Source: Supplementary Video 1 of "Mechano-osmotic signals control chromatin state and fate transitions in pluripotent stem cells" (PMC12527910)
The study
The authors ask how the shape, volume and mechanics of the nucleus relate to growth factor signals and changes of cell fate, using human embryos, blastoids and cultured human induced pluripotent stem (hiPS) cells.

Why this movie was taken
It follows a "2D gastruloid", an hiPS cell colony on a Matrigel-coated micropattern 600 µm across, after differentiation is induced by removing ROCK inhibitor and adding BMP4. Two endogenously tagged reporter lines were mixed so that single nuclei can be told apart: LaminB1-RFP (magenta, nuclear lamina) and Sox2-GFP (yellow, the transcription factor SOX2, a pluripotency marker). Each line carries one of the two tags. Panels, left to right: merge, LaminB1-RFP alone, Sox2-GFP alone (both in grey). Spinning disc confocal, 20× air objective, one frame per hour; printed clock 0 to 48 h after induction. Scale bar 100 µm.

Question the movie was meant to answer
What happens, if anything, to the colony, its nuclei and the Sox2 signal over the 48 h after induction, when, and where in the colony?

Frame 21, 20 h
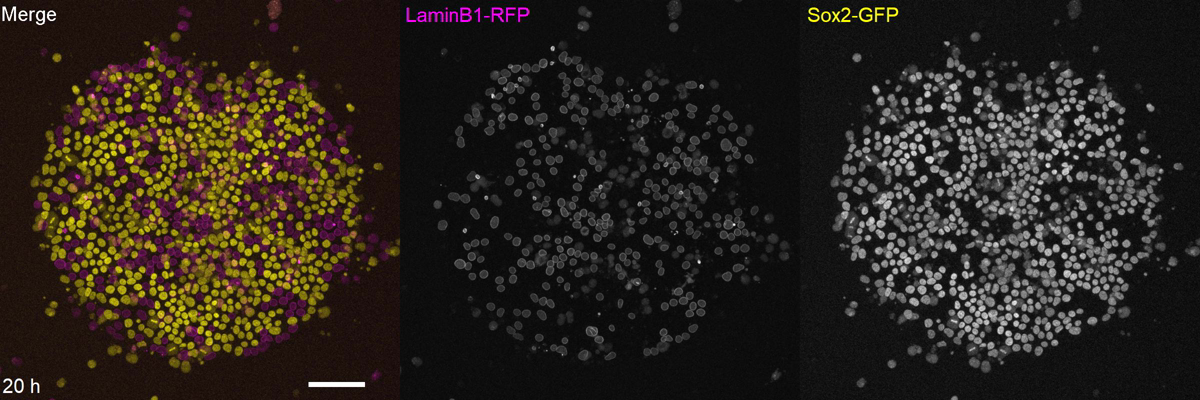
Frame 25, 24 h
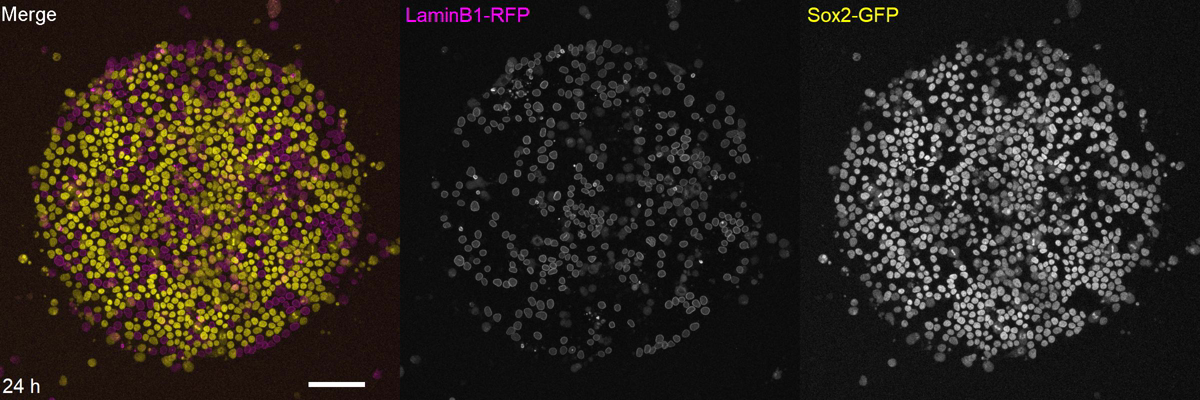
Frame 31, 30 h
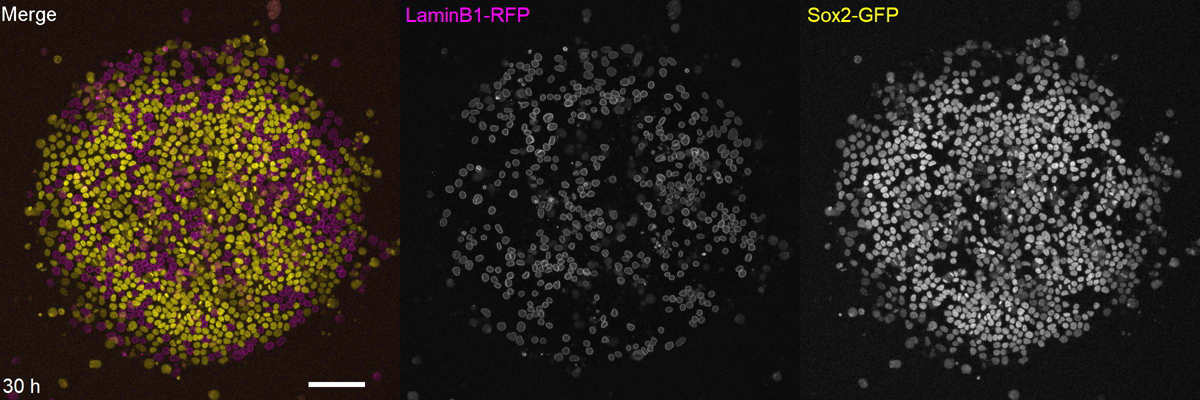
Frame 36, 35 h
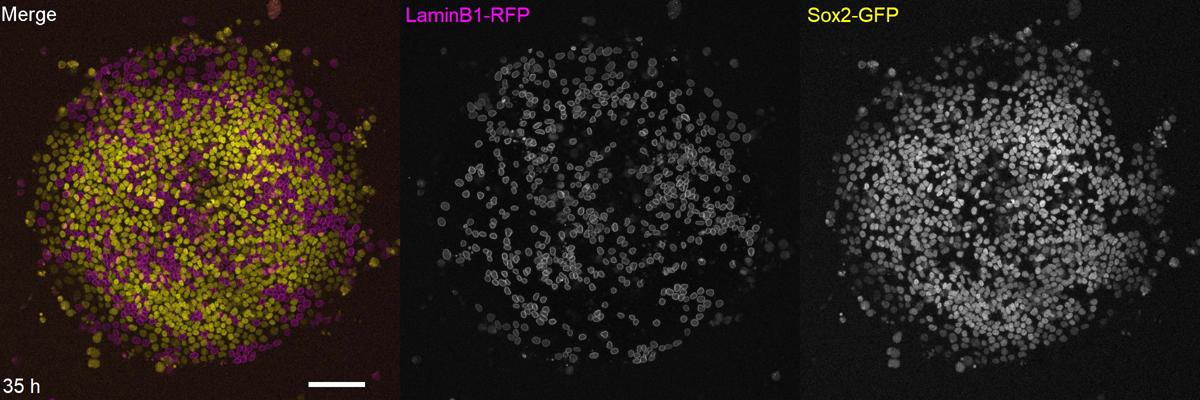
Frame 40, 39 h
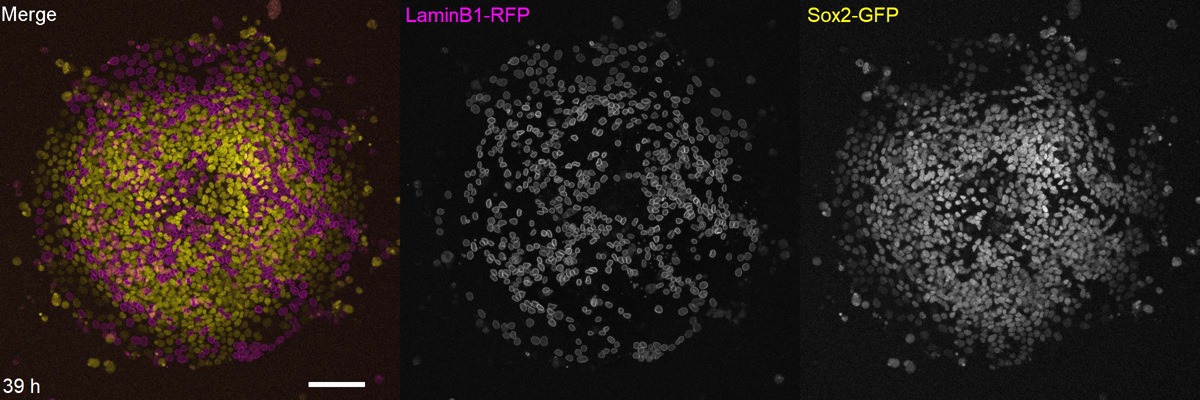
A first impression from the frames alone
The order of SOX2 loss around the rim may follow how far each edge sector retracted and re-spread. Seen: the upper margin retracts strongly, re-advances late and closes its notch only by about 24 h. The lower-left flank flattens around 8-12 h and then bulges out. These sectors have the deepest early SOX2 dimming at 24-35 h, while the right and lower-right flanks stay SOX2-bright until about 39-43 h. Distance to the edge alone predicts an even ring. Inference: cells that recently crawled or flattened onto free matrix may respond more strongly to BMP4, through receptor exposure, lower density or tension. The match is imperfect because the right margin also advanced early, and this is a single colony.

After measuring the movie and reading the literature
Late-returning colony edges may lose SOX2 earlier
In a single stem-cell colony, stretches of rim that returned last after an early contraction tended to lose the pluripotency marker SOX2 a few hours sooner, but how far they had pulled back did not predict it, and cause is untested.

This rests on one colony, with no replicate movie, no BMP-signalling reporter and no tracking of rim cells back to the retracted edge. Cause cannot be judged.

After ROCK inhibitor removal and BMP4, the colony contracts, re-spreads, then loses SOX2 from the outside in. The first reader proposed that rim stretches which retracted furthest and returned late lose SOX2 first.

Seen: the edge moves unevenly. The top pulled in about 115 µm and returned at 23-24 h; the lower-right pulled in 40-50 µm and returned at 15-16 h. Rim SOX2 is also uneven, clearly at 28 h (p=0.006), borderline at 24, 32 and 36 h. Parts of the description fail: the right flank is not late (half-level about 30-31 h), the lower-right catches up by 36 h, and the top is deepest only 60-120 µm inside the edge.

How far an arc retracted does not predict SOX2 timing in the rim bands (all rotation p at least 0.09). When it returned does, modestly. Of 21 pairs among seven arcs, 14 run as predicted, 3 against and 4 tie; arcs were drawn after seeing the data. Sliding windows without chosen arcs give rho -0.45 to -0.60, rotation p=0.01-0.03, over the outer 80 µm. Against this: the link weakens to -0.19 to -0.40 without the bottom/lower-right stretch, is not significant with half-return time or, in the 36-degree window, in a 30-120 µm band, is weak among single nuclei once distance and crowding are included (p=0.09-0.59), and was not significant for decline from each place's own 20 h level in an earlier test (p=0.20). The mix of the two cell lines predicts rim SOX2 equally well (rho 0.54-0.72), though brighter nuclei are easier to detect. Many tests were run and power is low.

Shading or tilt does not explain the 28 h pattern, since LaminB1 does not share it; at 20 h it does.

Distance from the edge dominates (coefficient about 0.6), as expected from known edge-first differentiation and SOX2's response to accumulated BMP signal. The paper reports compaction, reflattening and the radial pattern, with SOX2 by ring to 24 h, and no sector analysis in the parts read. What is left as new is a hypothesis: at equal depth, late-returning rim loses SOX2 sooner. It needs many colonies, scored for return time, clone mix and a SMAD reporter.

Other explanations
1. Late return (recent crawling/flattening) sensitises edge cells to BMP4: about 20%. For and against as above; the distance-retracted half of the idea is not supported. Weakens without the bottom/lower-right arc; absent with half-return time; no SMAD data.
2. Mosaic clone patches or marker-detection bias alone: about 12%. For: SOX2-line fraction rho 0.54-0.72. Against: bright SOX2 nuclei are easier to detect and blur into neighbours, so the correlation is partly built in; exploratory.
3. Imaging tilt, shading, thickness or debris: about 8%. For: at 20 h SOX2 and LaminB1 vary together (r=0.70). Against: not at 24-36 h (r=0.12-0.25, p at least 0.29).

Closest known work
Nearest opened: PMC4585749 (passages): hESC colony edge differentiates first, band of constant mean width (149 µm, SD 59), edge has higher myosin and traction. Same: edge-first. Differs: unconfined colonies, no edge-movement history.
PMC10874454 (passages): SOX2 falls with time-integrated BMP; signal restricted to the edge from about 12 h; radial averages.
PMC5769627 (passages): radial pSMAD1 gradient; discusses density-dependent receptor accessibility (Etoc 2016, not opened).
PMC13065977 (passages): density and SOX2 stability set 2D gastruloid variation; azimuthal averages.
PMC13759244 (passages): live SOX2 heterogeneity between gastruloids; one latent feature includes an unequal edge sector; no link to edge movement.
PMC9867713 (passages): epithelial disruption exposes BMPR1A and raises BMP4 response, in GPC4-knockdown cells.
Left as new, if true: sector-by-sector link of edge return time to SOX2 loss at equal distance from the edge. Not found in ten searches of open literature.

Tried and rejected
My first draft called the link unsupported and driven by one arc; the arc count and jackknife and wider windows went against that, so it was softened. 8-, 12- and 16-sector binnings vary with offset (return vs half-time -0.54 or -0.25 in the same 12 sectors). Fixed-position band: debris and sparse arcs, own-baseline half-time reversed sign. Own-baseline tests in a check showed none (retraction 0.01-0.02; return -0.23, p=0.20, at 28 h). At 20 h retraction and return did correlate with rim SOX2 (p=0.01-0.06), but LaminB1 varies with SOX2 then. In the 30-120 µm band retraction distance strengthens without the bottom arc (-0.45 to -0.66; no p value). Sharpness filter: no change. First injected-signal control badly built and discarded; surrogate power test finds a true r of 0.7 half the time, 0.5 30%. Many tests, no multiple-testing correction; nuclei are intensity peaks, not tracked.

